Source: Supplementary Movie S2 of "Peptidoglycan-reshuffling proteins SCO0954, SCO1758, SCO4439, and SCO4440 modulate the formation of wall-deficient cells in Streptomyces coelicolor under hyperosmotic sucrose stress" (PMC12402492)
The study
The authors examine how certain genes affect the formation of wall-deficient cells in the filamentous bacterium Streptomyces coelicolor under hyperosmotic sucrose stress, using mutants and an overexpressing strain.

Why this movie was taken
To follow the stress-induced cells over time in the wild-type strain overexpressing sco0954, a putative methionine N-acetyltransferase gene. Cultures grew on solid GYM medium with 0.64 M sucrose; filming began at 48 h, once round stress-induced cells (also called extracellular vesicles) were already present beside the thread-like hyphae. Green is SYTO-9, a DNA stain. Single panel, confocal fluorescence. Images every 13 min, 26 frames; the printed clock (hours:minutes, consistent with that interval) runs from 00:00 to 05:25. Scale bar 8 µm.

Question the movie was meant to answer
How do the round cells and the hyphae behave over several hours in this strain under high sucrose?

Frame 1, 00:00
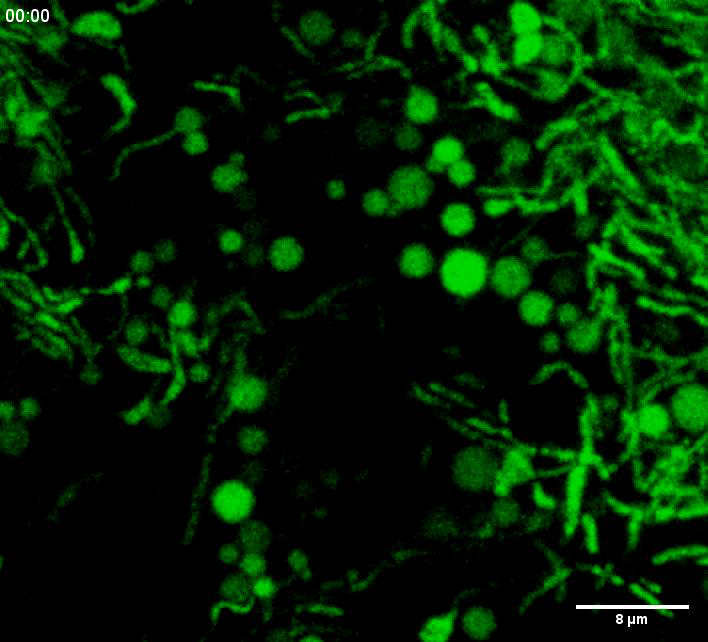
Streptomyces coelicolor normally grows as branching, multigenomic hyphae: new peptidoglycan is inserted at the tips, and the wall holds turgor and keeps each filament a narrow tube. In the related actinomycete Kitasatospora viridifaciens, high sucrose slows growth, and membrane-bound cells carrying DNA are extruded from tips that have stopped extending (PMC6279842). Lacking a complete wall, such cells round up under membrane tension, and the external sucrose helps keep them from bursting. S. coelicolor wild type formed no such cells in that study, and only small hyphal bulges on GYM with 0.64 M sucrose in another (PMC13238533), so their abundance here is itself notable. Related work links SCO0954, a putative methionine N-acetyltransferase, to peptidoglycan remodelling (PMC13238533), but one strain alone cannot show what its overexpression contributes.

After 48 h of stress, both forms already coexist. Dense mycelium borders clearer areas where spheres roughly 1–3 µm across sit singly or in clusters, many wider than the hyphae. SYTO-9 fills most of them, so they carry nucleic acid and are not empty membrane; their uneven brightness may reflect DNA content, dye uptake or depth in the confocal section. Several spheres touch hyphae or taper into a thread, and some filaments are swollen, consistent with a hyphal origin, though no release has been witnessed yet. Viability, growth and division remain open.

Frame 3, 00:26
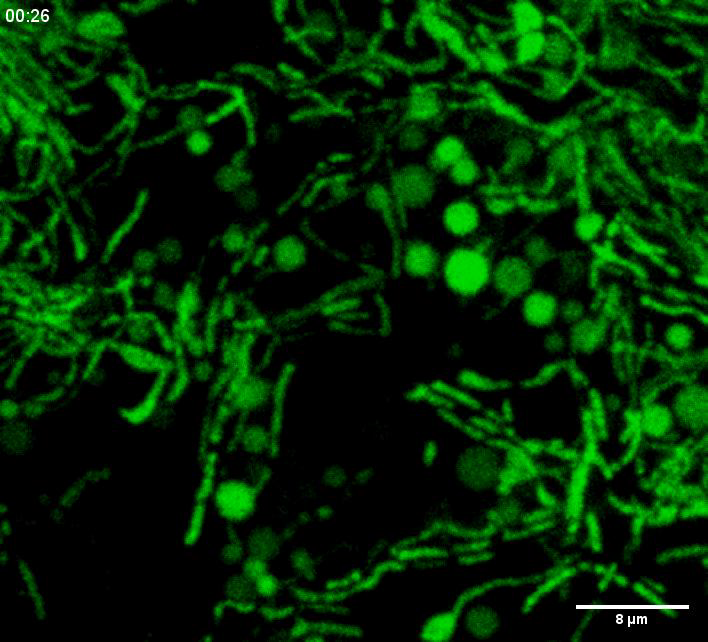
The spheres persist without visible swelling, division or lysis, while the surrounding mycelium looks much denser, mostly because more of it now lies in the focal plane. Whole filaments several micrometres long appear along their length within 13 minutes, too fast for ordinary tip extension, especially under sucrose. One faint hypha beside the lower sphere cluster brightens with its tip in place. Some growth may be hidden here, but the clear areas noted earlier evidently held hyphae out of focus.

This view strengthens the case for a hyphal origin. The teardrop-shaped cell now runs into a thread roughly 9 µm long that reaches the mycelium, and a sphere at the right-hand mycelial edge sits at the end of a hypha. That sphere was already there, dimmer, so this is not a release event, and overlap could mimic continuity.

SYTO-9 is interrupted along many filaments, probably marking gaps between nucleoids or cross-walls. One small isolated sphere is lost from view, through bursting, movement or defocus.

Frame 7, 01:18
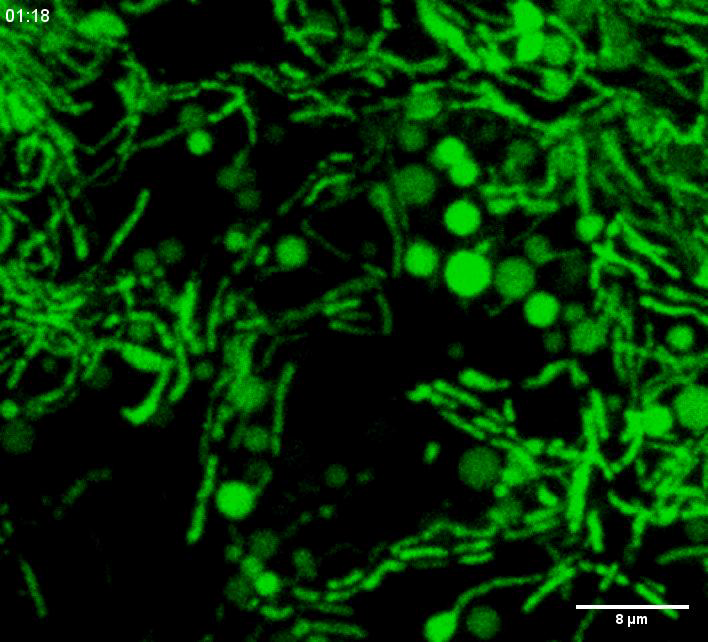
Both forms are close to a standstill in shape, while their SYTO-9 staining deepens. Over 52 minutes the main spheres keep their neighbours and nearly all their sizes. None visibly swells, bursts or divides, and the touching pair neither separates nor merges. Such steadiness suggests that the sucrose outside nearly balances the osmotic pressure within, sparing membranes that probably have little wall support. Unchanged size also argues against rapid growth, though wall-deficient bacteria can take many hours to proliferate.

The hyphae are equally quiet: exposed tips shift by no more than about 0.3 µm, whereas unstressed Streptomyces tips typically extend by micrometres per hour. Osmotic stress, the culture's age, or SYTO-9 and illumination could each explain this arrest. Several initially dim spheres nevertheless gain roughly 10–75% in signal. With so little growth, continuing dye entry or binding is likelier than new DNA, although focus may contribute, so brightness cannot be read as DNA content.

The sphere at the hyphal end stays there without enlarging or detaching, and the teardrop-shaped cell keeps its thread. These persistent contacts fit lasting connections, or arrested outgrowths, but still show no release.

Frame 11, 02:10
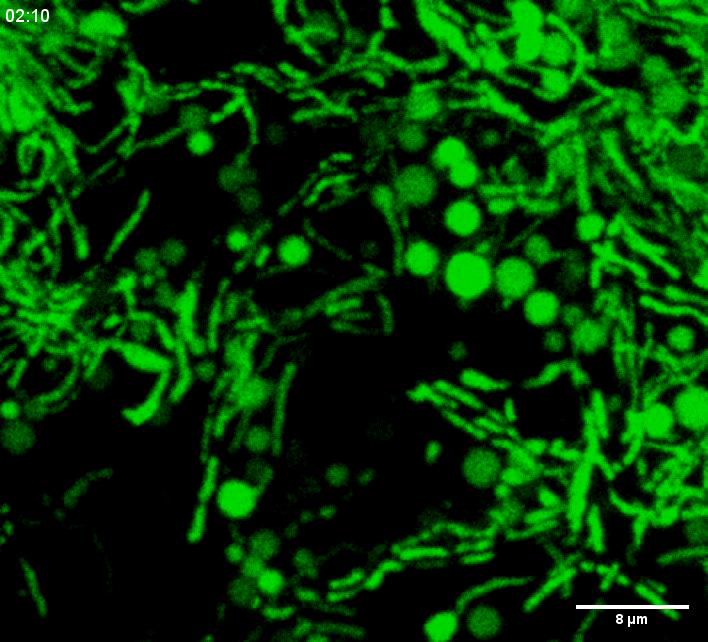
The arrest is no longer uniform. The teardrop-shaped cell begins to round off at its neck. Its junction stains about as strongly as the thread until 01:31, then falls to roughly one to two thirds of the thread's signal from 01:44, and the taper turns blunt. Cytoplasm or DNA may be withdrawing as the neck narrows or seals, but an unstained membrane link could remain.

Within the upper-right mycelium, two round, SYTO-9-stained bodies about 1.9 and 2.5 µm wide appear together in a single 13-minute step, by 01:57, and persist. Staining elsewhere hardly changes in that step, so a field-wide focal shift is unlikely. Fast extrusion of hyphal cytoplasm is one possibility; a 2.5 µm sphere would need the contents of roughly 20 µm of a 0.7 µm-wide hypha. They arrive full-sized, however, with no visible neck or breach, so existing spheres moving into the plane fit at least as well.

Beside the touching pair, a dim sphere disappears early, by lysis or displacement, and a smaller one slowly brightens nearby. The other large spheres, the tips and the cell at the hyphal end hold still, while SYTO-9 signal continues to rise.

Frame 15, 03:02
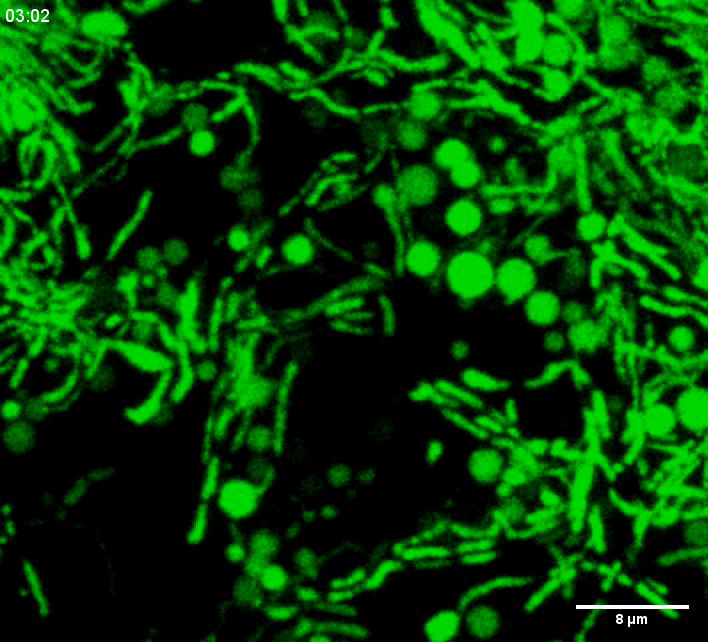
Most of the colony stays static, but one large round cell contracts. Beside the lower-right hyphae, its stained outline narrows from about 2.5 to 2.2 µm while its signal rises by about half. If the cell is really spherical and stays in focus, that is a loss of roughly a third of its volume, as water loss under sucrose could cause; sharper focus would look similar. Other spheres brighten without narrowing, so extra dye alone does not explain the contraction.

Above the touching pair, two short crossing hyphae give way within 13 minutes, at about 02:49, to a longer, nearly continuous chain of hyphal segments reaching toward a round cell. A faint sphere to its left vanishes in the same step, and a similar one appears about 3 µm away beside the chain. A filament slipping free of tangled mycelium could have shifted both; tip growth would not remove a neighbour. This supports displacement for the round bodies in the upper-right mycelium too, which are still present.

The teardrop-shaped cell's junction stays faint, about a third of the thread's signal by the end. Tiny protrusions beneath the largest sphere and its neighbour persist without clear lengthening. They could be stalled buds or attached fragments, but show no active proliferation.

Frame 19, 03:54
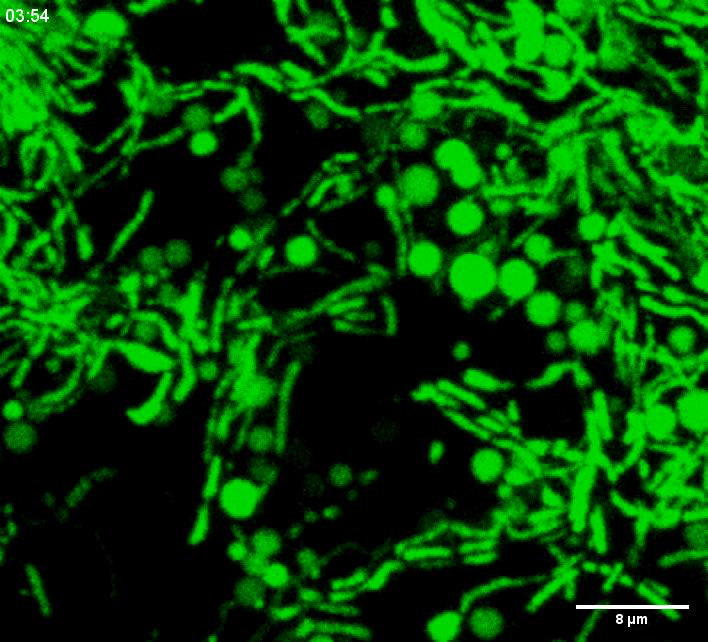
The hyphae and most large spheres stay arrested, but the round cells embedded in the upper-right mycelium are transient. The larger of the two that had appeared there contracts in outline from 2.5 µm at 02:49 to about 1.8 µm by 03:15, before its centre dims strongly, and both are gone by 03:41, leaving fine filaments. Narrowing before fading is what a sphere shows as its cap leaves the focal plane, so arrival and loss within two hours suit local changes of depth better than stable new vesicles. Lysis could also remove wall-deficient cells, but no ghost or spilled DNA is visible, and some hyphae nearby sharpen as the spheres fade.

A rod-like, stained fragment about 1 µm long appears beneath the two largest spheres at about 03:28 and remains. It is probably not newly shed: until about 01:57 a similar fragment lay at the same place, at the end of a fine thread from the neighbouring sphere. A thread tilting out of the plane and back would explain both, and the protrusion under the largest sphere is still attached. The touching pair's notch looks shallower at the end, but dense staining hides any internal boundary, so this is too slight to call fusion.

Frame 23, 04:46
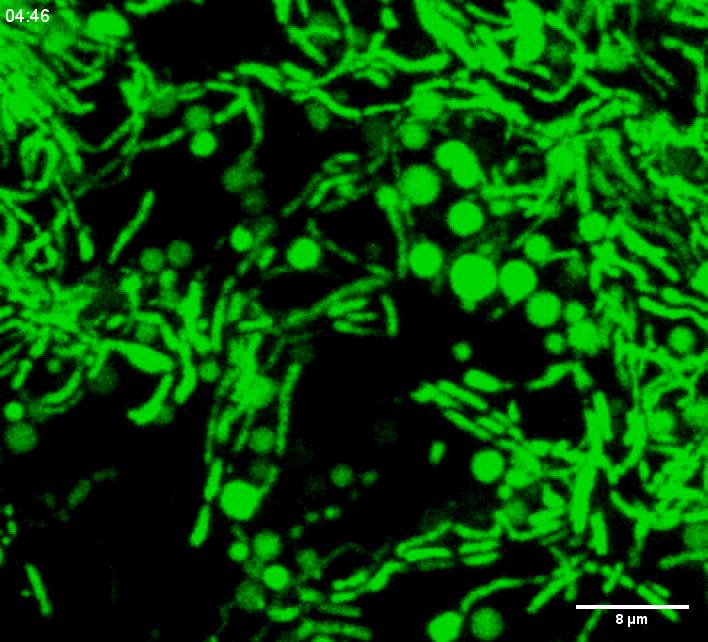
Most of the population stays arrested, but a few round cells begin to leave view in two places. Along the right-hand mycelium, two neighbours about 2.3 and 2.8 µm wide remain bright through 04:20; by 04:46 their stained outlines have contracted, the larger has dimmed, and the smaller still has a bright centre. Another sphere in the upper-right mycelium nearly disappears. Adjacent hyphae stay sharp, and one becomes clearer as the pair contracts, so local sinking or tilting of the mat is the likeliest cause there.

In the lower cluster, a small sphere lying between several others fades and turns patchy from about 04:20, while the neighbours touching it stay bright. Because they hold focus, membrane leakage or lysis is a stronger possibility here, but a small sphere could also slip in depth; without a membrane or viability marker death cannot be established.

The small sphere that had been drifting beside the touching pair is gone by 04:07; short rod-like staining is later visible nearby, but no conversion is seen. The pair keeps its notch. The protrusion beneath the largest sphere stains more strongly but neither lengthens nor detaches, and the sphere at the hyphal end remains in place: still no evidence of budding or release.

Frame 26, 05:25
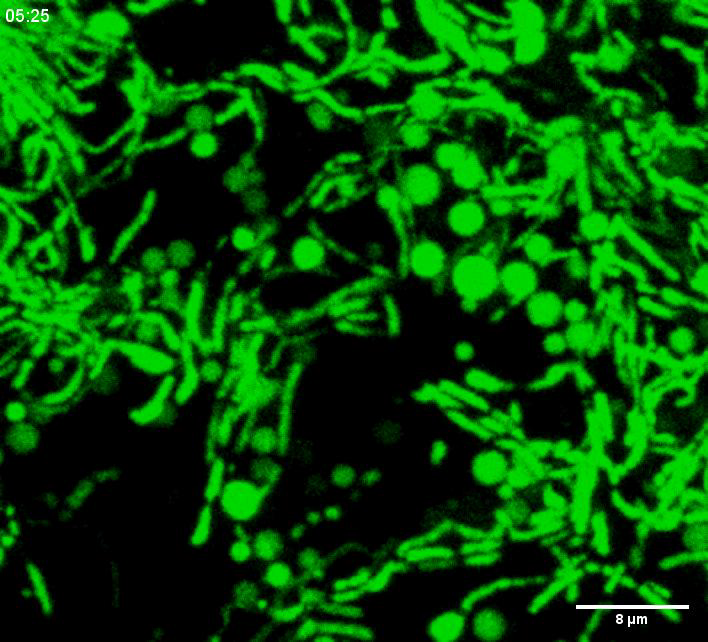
The population ends the movie largely arrested, while the upper-right mycelium keeps dropping out of view. Between 04:59 and 05:25 a curved filament and then a long hyphal segment crossing that mat disappear along much of their length, and almost no new filament replaces them. The one-sided, regional loss suits that part of the mat sinking or tilting out of the focal plane better than tip growth; fading of dying hyphae cannot be ruled out.

The two contracted round cells along the right-hand mycelium fade to dim discs by 05:12 and are unrecognisable at the end; sharp hyphae, including a curled one, occupy their area, again favouring displacement. In the lower cluster, the patchy sphere between its neighbours is gone by 05:12, and the stained outline of another then contracts, while the rest stay bright. These are the better candidates for leakage or deflation, though still unproven.

The touching pair's boundary is at least as clear as before, arguing against fusion. The largest spheres, their protrusions and the sphere at the hyphal end persist unchanged. Over five hours, then, many round cells endured under sucrose, with no demonstrable division or release. Whether sco0954 overexpression contributes needs a matched wild-type control.

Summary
In *S. coelicolor*, the wall confines cytoplasm within narrow hyphae. In a related actinomycete, hyperosmotic sucrose slows growth and DNA-containing cells are extruded from arrested tips (PMC6279842). Here, both forms already coexisted at 00:00, and SYTO-9 showed nucleic acid in the spheres. The apparent thickening of the mycelium by 00:13–00:26 was mostly hyphae entering focus. Tips and most spheres were then almost stationary, while average SYTO-9 signal over the field rose about twofold, levelling off near 05:00. Continuing dye uptake probably explains much of this rise; recordings of two mutants from the same study show no comparable rise.

Other changes were local. The teardrop-shaped cell's stained neck thinned from 01:44. Round bodies appeared in the upper-right mycelium by 01:57 and were gone by 03:41; hyphal segments rearranged at 02:49. After 04:20 round cells faded along the right-hand mycelium, and hyphae vanished in the upper right after 04:59. Regional timing and outlines that narrow before fading favour displacement through the focal plane. One lower-cluster sphere that vanished by 05:12 among bright neighbours is a better candidate for lysis. The largest sphere, about 3.2 µm wide, the touching pair and many clustered cells persisted to 05:25. Sucrose probably helped preserve them osmotically, but their viability is unknown.

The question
The movie answers partly. Many round cells persist from 00:00 to 05:25 without demonstrable proliferation. Spheres whose staining was far from saturated at first kept widths of about 2.1 and 2.8 µm within roughly 0.2 µm; the small apparent widening of the brightest ones cannot be separated from saturation of the signal. The touching pair stays distinct at the end. Tips that could be followed show little extension. Cells continuous with filaments at 01:18 suggest a hyphal origin, but they existed before filming and no complete release is seen.

Disappearances cannot be assigned to death because cells may leave the focal plane. A single plane, unknown viability and the short duration limit the conclusion. Other work found only small hyphal bulges in wild type on GYM with 0.64 M sucrose (PMC13238533), so the abundant spheres are consistent with an effect of the strain; without a matched wild-type recording, the effect of sco0954 overexpression on their behaviour cannot be judged.

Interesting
1. One round cell beside the lower-right hyphae narrows from about 3.0 to 2.2 µm between 00:00 and 02:49, then holds nearly steady. A true sphere would lose over half its volume, perhaps by water loss. Its more than threefold brightening from 00:13 is weak evidence for concentration, because other spheres brightened about as strongly without narrowing. Confidence is low, since sharper focus would look similar. Z-stacks with a membrane dye would give its volume.

2. The teardrop-shaped cell tapers smoothly into its thread until 01:31; from 01:44 the junction falls to about a third to two thirds of the thread's staining and stays mostly faint. This could mean retraction, sealing or detachment, or merely a DNA-poor neck. Confidence is moderate for the change, low for its cause. Membrane imaging and photobleaching of cytoplasmic fluorescent protein would test continuity.

3. Many hyphae show staining in short segments, and rows of roughly 1 µm bodies lie near the lower cluster. These might reflect compartmentation, fragmentation or spore-like development. The segmentation is clear, but its cause is uncertain. FtsZ, wall and membrane labels could distinguish septa from nucleoid gaps, and regrowth tests would show whether the bodies are viable.

